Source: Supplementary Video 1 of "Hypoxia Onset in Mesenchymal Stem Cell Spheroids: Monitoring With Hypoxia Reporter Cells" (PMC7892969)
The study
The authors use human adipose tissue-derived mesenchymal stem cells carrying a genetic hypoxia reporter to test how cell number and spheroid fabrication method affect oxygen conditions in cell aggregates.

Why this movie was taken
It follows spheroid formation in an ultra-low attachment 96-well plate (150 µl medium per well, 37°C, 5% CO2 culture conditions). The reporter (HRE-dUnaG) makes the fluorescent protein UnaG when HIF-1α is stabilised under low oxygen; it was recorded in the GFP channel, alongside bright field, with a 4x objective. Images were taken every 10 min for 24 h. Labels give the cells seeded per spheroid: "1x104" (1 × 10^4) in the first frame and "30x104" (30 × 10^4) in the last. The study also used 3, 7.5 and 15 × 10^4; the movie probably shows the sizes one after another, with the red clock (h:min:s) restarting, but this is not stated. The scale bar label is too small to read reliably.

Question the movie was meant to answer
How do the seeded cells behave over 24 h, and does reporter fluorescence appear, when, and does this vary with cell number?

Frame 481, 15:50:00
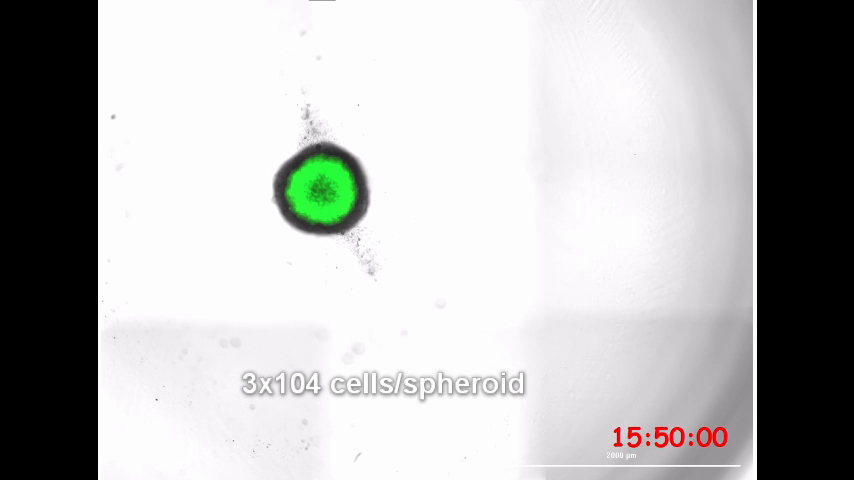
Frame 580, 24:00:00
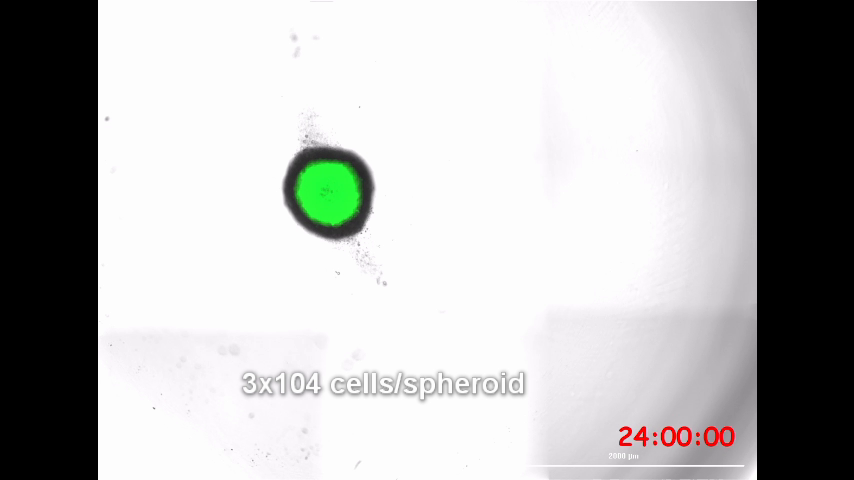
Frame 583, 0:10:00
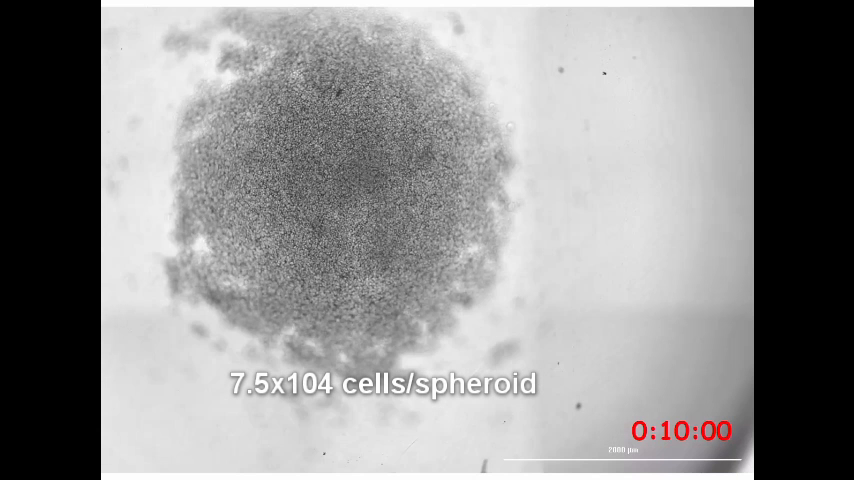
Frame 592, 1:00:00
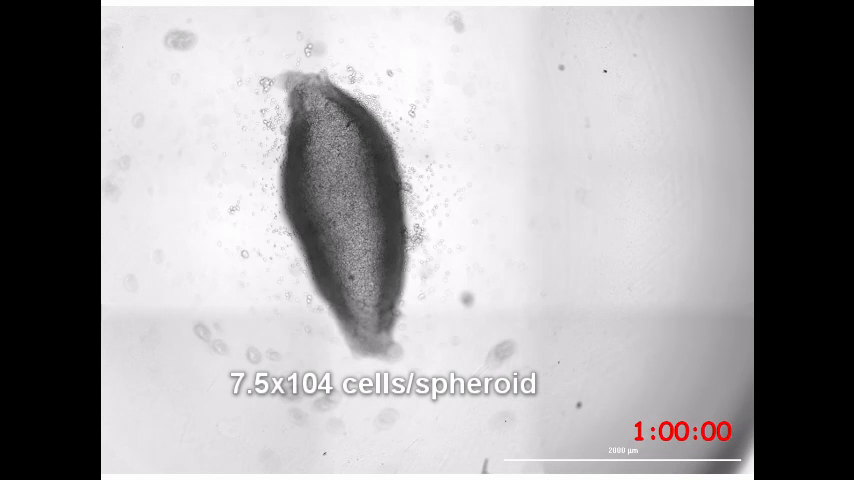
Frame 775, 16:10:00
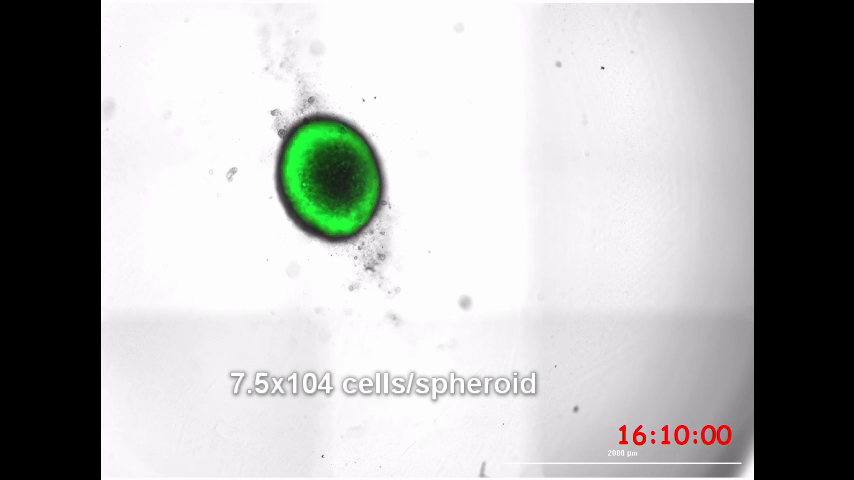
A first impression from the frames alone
Onset time is shared, but reporter brightness falls as cell number rises, suggesting a fixed shared pool such as bilirubin. Seen: onset is about 7 h in all three, yet by about 10:20 the 3 × 10^4 ring is brightest. Late on, 3 × 10^4 is clipped almost throughout, 7.5 × 10^4 is clipped only in its belt and 15 × 10^4 is dimmer still; 30 × 10^4 shows only a faint patch. More hypoxic tissue should not give less signal per area. Known: UnaG fluoresces only with bound bilirubin, which the medium must supply if the cells do not make enough, and every well holds the same 150 µl. Inference: with ten times more cells, bilirubin (or glucose for synthesis) per cell may run out, so dimness would report ligand or fuel and not oxygen. Total signal per well might then be roughly constant. This could also help explain silence at 30 × 10^4.

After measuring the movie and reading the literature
Bigger cell clumps glow dimmer from below
In one well per size, a low-oxygen reporter starts at about 6.5 to 7.5 hours in three clump sizes and looks dimmer in bigger clumps, but a used-up medium ingredient is an unlikely cause, because clumps in one fifth of the medium glow more, not less, as cells are added.

What cannot be tested comes first: there is one well per size, the movie is a rendered, partly clipped composite, and there is no viability stain, protein measure, bilirubin or glucose addition. Any cause is inferred.

The first reader saw the hypoxia reporter start together in three spheroid sizes and look dimmer as cell number rises, and proposed a shared, limited pool of bilirubin or fuel.

The pattern is real in this movie. Sustained signal begins at 6.4, 7.5 and 7.2 h for 3, 7.5 and 15 × 10^4 cells; before clipping, at 10 h, the brightest ring is 111, 74 and 55 units. From 12 h the 15 × 10^4 spheroid is dimmer than 7.5 × 10^4 in 13 of 13 hourly samples. The 30 × 10^4 spheroid shows only a brief faint patch. Total signal per well is similar at 9 to 10 h but not later, so a constant total fails.

Viewing side matters, though less than I first thought. In 13 rolling steps of the 15 × 10^4 spheroid its peak rose in 9 and fell in 4. The largest took the 99th percentile from 90 to 140, above 7.5 × 10^4 for about half an hour. After that roll the dark zone reaches the rim in 31 of 62 frames, so here it is not only a hidden deep core. The 3 and 7.5 × 10^4 spheroids did not show this (0 of 55 frames each).

The shared-pool idea meets contrary evidence in the paper. Drops held 30 µl, plates 150 µl. A limiting medium ingredient should run out first in drops, yet mean signal per cell there rises across all five sizes. Multiplied by seeded cells, 30 × 10^4 drops reach about four times a cap scaled from plates (bars read by eye). In favour of a pool, the same product levels off between 15 and 30 × 10^4 in plates. I put it at about 5%.

The better reading is oxygen limitation through the medium column with failing or dying cells. Plate oxygen is about 1% at 15 × 10^4 and slightly lower at 30 × 10^4; the authors report the decline and suggest death. Against it, 30 × 10^4 drops also measure about 1% oxygen but glow, and transferred 30 × 10^4 plate spheroids look bright in Fig. 2A. Flow cytometry and Fig. 2A also do not make 3 × 10^4 the brightest. Glucose loss joining in remains open. The finding is thus mostly reported already; the proposed mechanism is not supported.

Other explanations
1. Fixed medium pool of bilirubin or similar: about 5%. For: seeded cells x mean flow signal levels off in plates (8.4, 8.7 at 15, 30e4), and totals per well are close at 9-10 h. Against: in drops with one fifth of the medium the product keeps rising in 5 of 5 sizes (0.01, 0.09, 0.75, 3.0, 6.75), about four times a cap scaled from plates (1.7); in plates it rises fivefold from 3 to 15e4 (bars read by eye from Fig. 3A). Caveats: recovered cells may be fewer than seeded, and cells make some bilirubin themselves. The direct test (adding bilirubin) is missing.
2. Glucose exhaustion together with very low oxygen: about 15%. Glucose alone is disfavoured by the drop comparison, but better-oxygenated drops could spend less glucose. Human MSCs reportedly tolerate near-anoxia if glucose is present; medium has 1 g/L glucose. Untested.
3. Display, geometry and viewing side alone: about 15%. For: brightness changes on rolling (9 of 13 up); Fig. 2A has 7.5 and 15e4 saturated and 30e4 bright, opposite to the movie. Against: 15e4 remains dimmer than 7.5e4 in 13 of 13 hourly samples from 12 h despite rolls; flow signal falls from 7.5 to 15 to 30e4, n = 3 each; acquisition settings are stated once for all plate wells. Flow does not support 3e4 as brightest: per cell it is slightly below 15e4 and below 7.5e4.

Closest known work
Nearest: PMC7892969 (opened, source): per-cell signal falls at 15 and 30e4 in plates, with oxygen deprivation and death proposed. Left as new: only the timed, per-size brightening curves and, in one 15e4 spheroid, a dark zone that moves to the rim on rolling.
PMC11148168 (opened, passages): oxygen use exceeds diffusion through standard medium volumes in 96-well plates; differentiated cells, no UnaG.
PMC7313265 (opened, passages): oxygen gradients in the medium column steepen with cell density; A549, no reporter.
PMC10719273 (opened, passages): human MSC survival in near-anoxia depends on glucose; no spheroid reporter.
PMC11067257 (opened, passages): HRE-GFP hypoxic cores within 24 h in tumour spheroids.
PMC2376195 (opened, abstract passages): hypoxia-dependent element more active in anoxia than hypoxia; counts against simple silencing by anoxia.
PMC6959352 (abstract only): UnaG needs bilirubin to fluoresce; no depletion in spheroids.
No search returned a report of bilirubin limiting UnaG in spheroids.

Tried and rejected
Constant total per well: rejected after about 11 h; the near match at 9-10 h is left uninterpreted. Clipping as the cause of the ordering: rejected, it exists before clipping. Global exposure jump at frame 997: rejected, background unchanged. My first claim that rolling overturns the ordering: narrowed, the reversal against 7.5e4 lasts about half an hour and 4 of 13 rolls lower the peak. My general claim of a dark surface face: narrowed to 15e4. Absolute Video 1 against Video 2 brightness: not used, different instruments. Linearity of the rendered composite could not be tested.

